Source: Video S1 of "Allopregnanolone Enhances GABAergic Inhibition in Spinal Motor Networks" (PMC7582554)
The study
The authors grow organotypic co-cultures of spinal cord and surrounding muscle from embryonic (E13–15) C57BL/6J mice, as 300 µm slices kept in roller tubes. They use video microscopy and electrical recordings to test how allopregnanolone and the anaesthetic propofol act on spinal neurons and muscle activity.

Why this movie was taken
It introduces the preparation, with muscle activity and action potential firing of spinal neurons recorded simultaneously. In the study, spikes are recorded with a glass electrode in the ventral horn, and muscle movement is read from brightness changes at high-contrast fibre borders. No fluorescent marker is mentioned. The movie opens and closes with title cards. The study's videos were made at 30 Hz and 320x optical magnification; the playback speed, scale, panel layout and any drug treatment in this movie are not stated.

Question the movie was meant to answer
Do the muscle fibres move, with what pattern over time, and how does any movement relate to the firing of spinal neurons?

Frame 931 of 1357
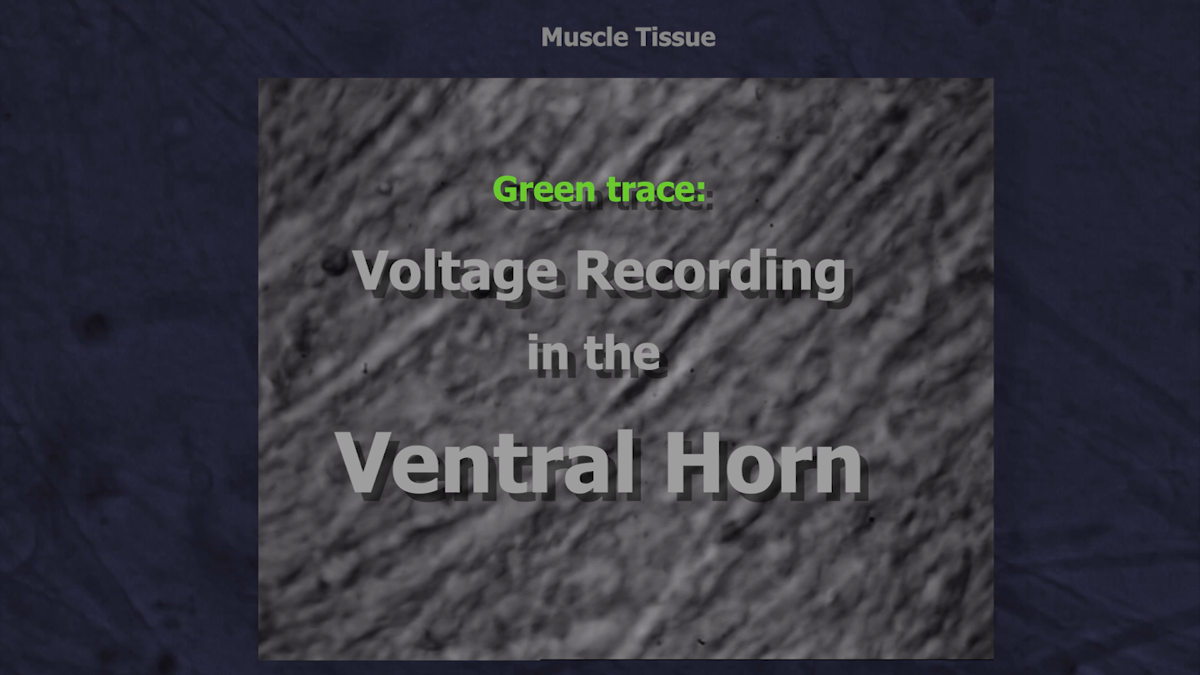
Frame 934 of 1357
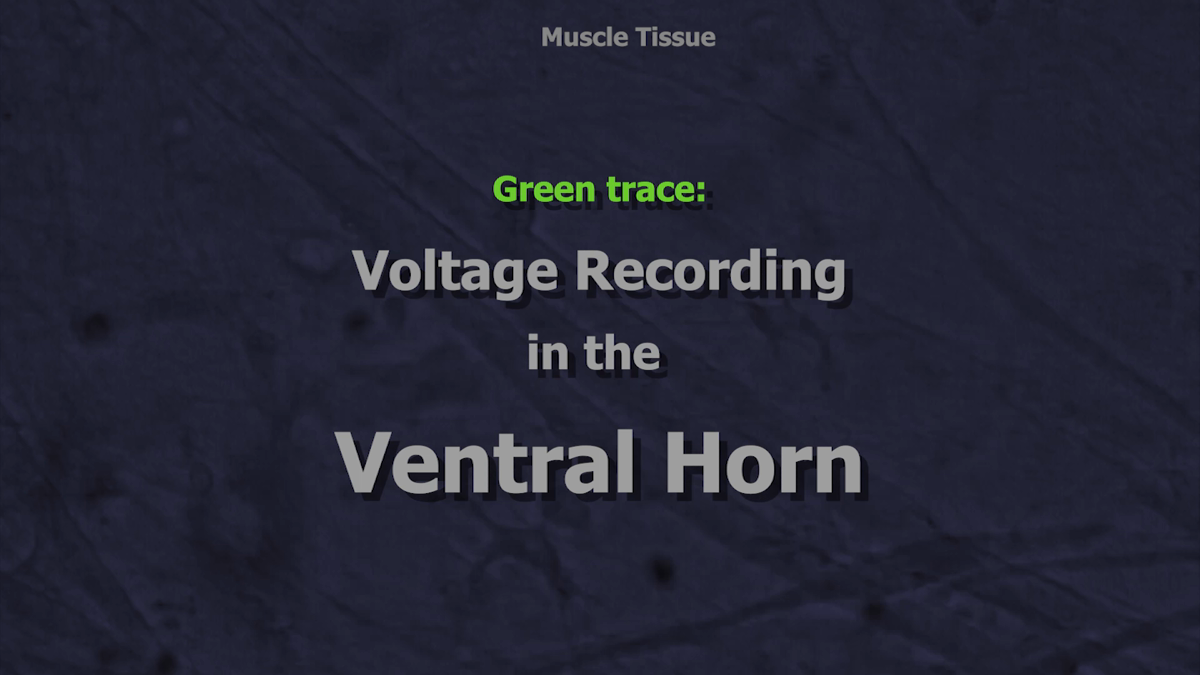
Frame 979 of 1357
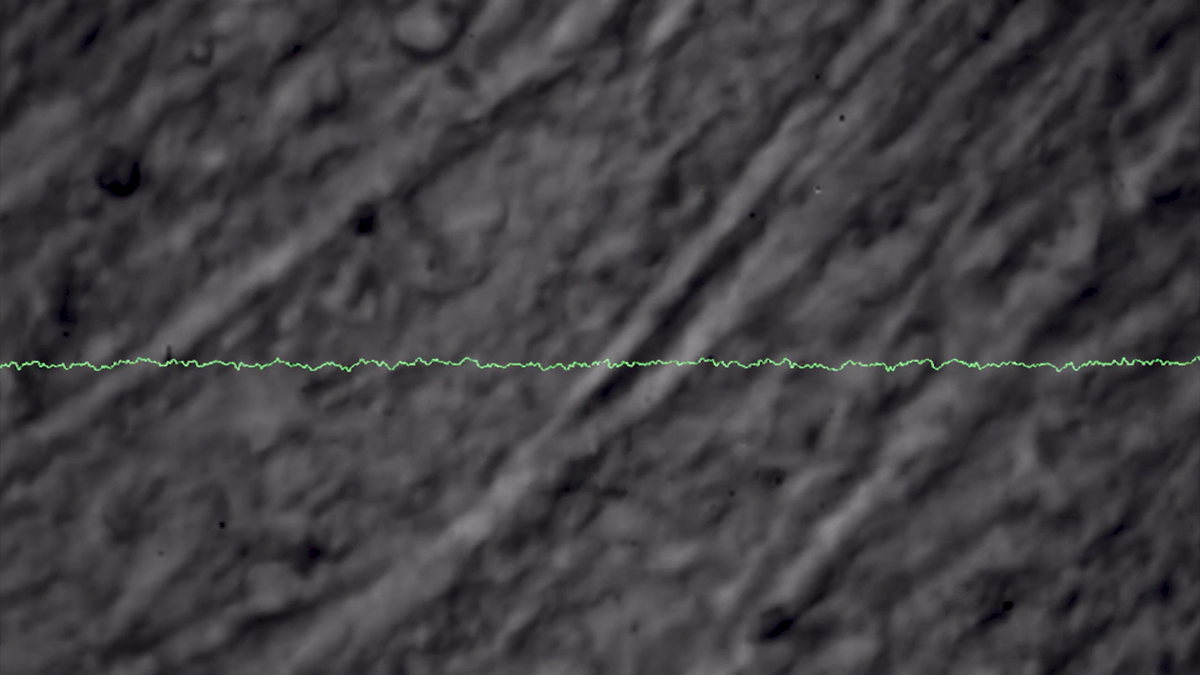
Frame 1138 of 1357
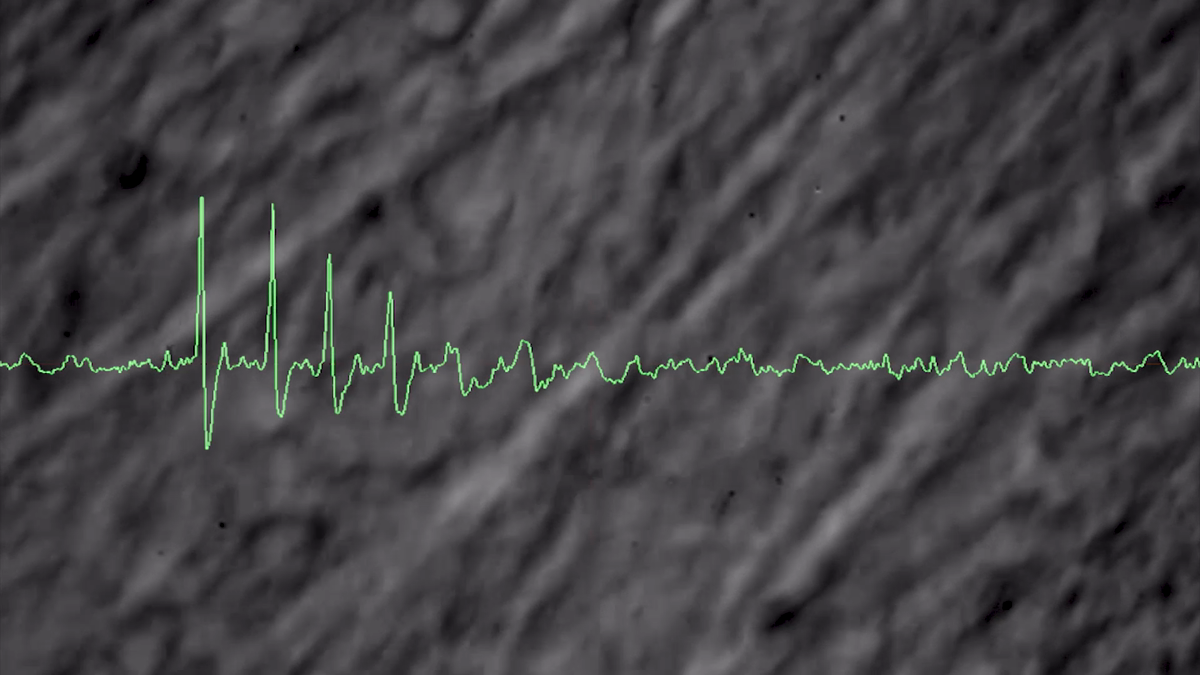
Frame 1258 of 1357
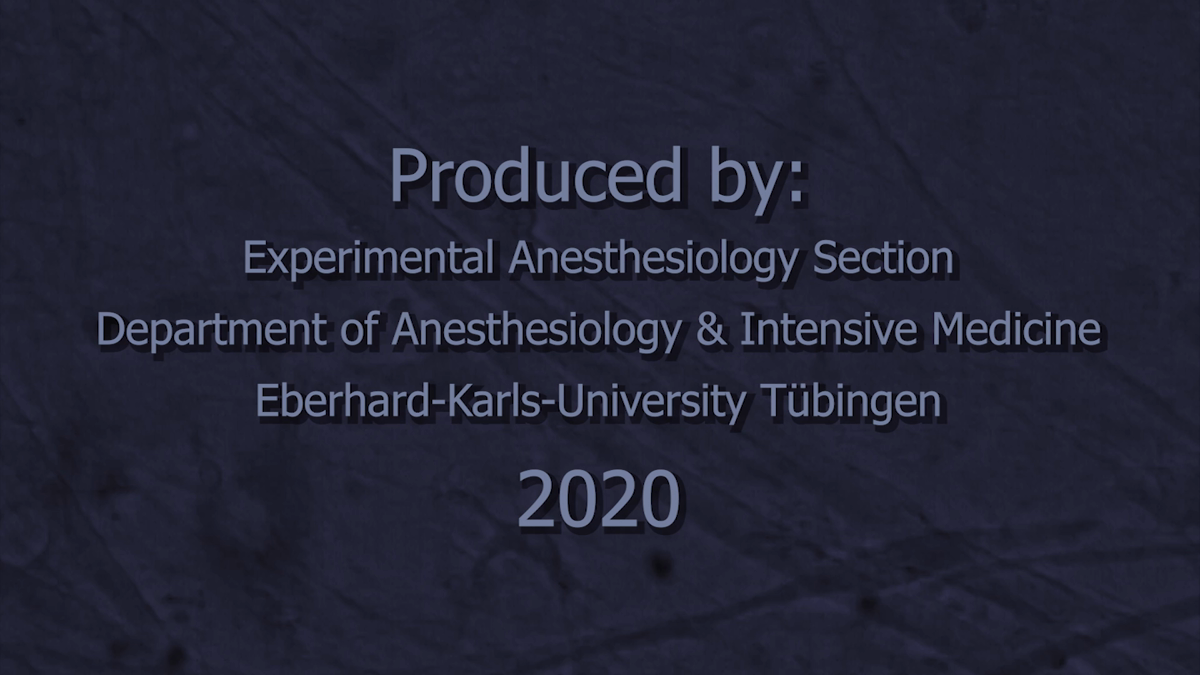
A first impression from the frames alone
One neuron's spike train seems to continue at the same rhythm while its spikes collapse toward the noise. The trace shows four tall, shrinking spikes, then smaller and rounder deflections that continue at roughly the same spacing for about three more cycles before merging into noise. Even spacing across the collapse suggests a single neuron still being driven while its sodium channels inactivate (incipient depolarisation block), rather than several neurons of different size. It could also be failure of the somatodendritic spike with the initial-segment spike surviving. If the axon kept firing, the muscle would receive more drive than a count of tall spikes suggests. The notes mention shrinkage but not the preserved rhythm. This rests on one clearly visible trace; the mechanism is inference.

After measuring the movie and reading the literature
A neuron's shrinking spikes briefly keep their beat
In one recording from a mouse spinal cord culture, spikes that probably come from a single neuron shrink and broaden early in four of eight bursts, and in three of those four small deflections carry on near the same beat for a few cycles before the spikes fade out and later grow back.

What was not tested comes first: no membrane potential or axon recording exists, so neither the cause of the shrinkage nor continued output to the muscle is shown, and everything comes from one electrode in one culture.

The observation itself holds. In frame 1138 four tall spikes 71, 57 and 60 pixels apart shrink, and smaller, rounder deflections follow 58, 75 and 70 pixels apart. Two are far above anything in 61 quiet frames; the third is marginal. If the 246-pixel ripple in quiet stretches is 50 Hz hum, firing is about 170-215 Hz.

Spikes collapse deeply in four of eight bursts. A beat in the tail is significant in three of those four, and in none of 61 quiet frames. But it is brief. Leave out the clear small events and it is gone in two of the three; the fourth burst misses significance and its continuation shows none. Over whole tails, intervals are only loosely regular, and not at all at the strictest threshold. So the neuron keeps time for a few cycles, not through the whole silent phase.

The best reading is one neuron nearing depolarisation block. Spikes broaden as they shrink, and faster bursts collapse further (rho 0.88, eight bursts). Late in bursts, longer gaps go with larger spikes (rho 0.62, 15 intervals), though within bursts the preceding gap does not predict size (rho 0.14, 48 intervals). Any inactivation would therefore have to build up over several spikes. Several neurons of graded size are less likely but were not sorted out. Movement is unlikely, since two bursts collapse while the image is still near relaxed.

The first reader's other idea, a failing cell-body spike over a surviving initial-segment spike, gains some support and some contrary evidence. A plateau precedes the main peak in 19 of 79 spikes, in 17 of 41 small or medium ones but only 2 of 38 large ones, and frame 1141 shows two separate humps. However, plateaus are easier to see on slow rises, and their height may grow with the peak in late spikes (p=0.052).

The extra muscle drive is untested: displacement saturates in all eight bursts.

The paper does not report this. Figure 4, its only figure of this experiment, reduces spikes to ticks, the other six figures do not show spikes, and the counting threshold would miss small events. The nearest paper opened, PMC13072004, shows the same shrinking and broadening in cortex, including extracellularly. What remains new is the case: spontaneous bursts in a spinal cord-muscle culture, with a briefly held beat. It is mainly a caution about threshold counts in bursts.

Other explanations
1. Several neurons of graded size firing in turn. For: single electrode, background rises in bursts, tails soon lose the beat. Against: ordered shrinkage in 4 of 8 bursts, then regrowth. No spike sorting was possible on a rasterised trace. 0.13 for the main pattern; some other-cell events in the tails are likely.
2. Ringing, filter or mains interference. Against: 0 of 61 quiet frames pass the beat test, beat lags differ from hum periods, sizes exceed quiet events. 0.02.
3. Tissue or electrode movement during contraction. For: image change rises in every burst, and at 1036 and 1138 it is already 0.47 and 0.34. Against: in 1000 and 1102 the image is still near relaxed (0.01, 0.02) in the frame showing the collapse, and 1144 has a full-size spike at 0.56. Exact alignment of trace to image is unknown and the electrode is not in view. 0.05.
4. For the plateau only: a second, coupled cell or presynaptic axon 0.25; slowing in one compartment or coarse sampling 0.35.
5. Synaptic field potentials for the smallest, roundest events: possible, 0.20.

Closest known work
Nearest: PMC13072004 (opened). Cortical spikes before spreading depolarisation shrink and broaden into depolarisation block in whole-cell, cell-attached and extracellular recordings; it names sodium channel inactivation and warns that sorting loses such spikes. Same signature and same counting warning. What is left as new: the case itself, in spontaneous bursts of a spinal cord-muscle co-culture, with a beat held for a few cycles in 3 of 4 collapsing bursts and regrowth afterwards.
PMC5221759 (opened): model of initial-segment spikes that do not activate the soma; cortical, and fast inactivation was not a main factor there.
PMC4325909 (opened): modelled motoneurons, axon-to-soma invasion failure; antidromic.
PMC5987634 (opened): initial-segment contribution to extracellular spikes; no burst collapse in the passages read.
PMC7198714 and PMC5626830 (opened): bursting in spinal and ventral horn cultures; no within-burst collapse in the passages read.
PMC12295800, PMC3403366: search listing only, not opened.

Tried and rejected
Muscle follows the hidden spikes: could not be tested. Image change reaches 0.63-0.70 in all eight bursts whether or not spikes collapse, the measure saturates, and the recorded cell is not known to reach these fibres.
Beat beyond the clear small events: not found in 1036 or 1138, weak in 1102.
Strong regularity statistic from hand-picked intervals: withdrawn in favour of automatic detection, which is weaker and fails at the highest threshold.
Size against preceding interval within bursts: not found (rho=0.14, n=48). The hand-picked late-event rho of 0.90 is replaced by the automatic 0.62, n=15.
"Shoulder nearly constant in all recovering spikes": narrowed, since the automatic test finds a plateau in 10 of 26 late spikes and its height may rise with the peak. Simple onset-to-peak time did not correlate with size (rho 0.00).
Stitching frames: only two pairs overlap by 100 px (1003-1006, 1102-1105) and two by 712 px (1108-1111, 1213-1216), so intervals were measured within frames; 1213 and 1216 are one burst, counted once.
Spike sorting, the sound track, paired axon or intracellular recording: not available.
Ten searches of open papers found no report in this preparation.

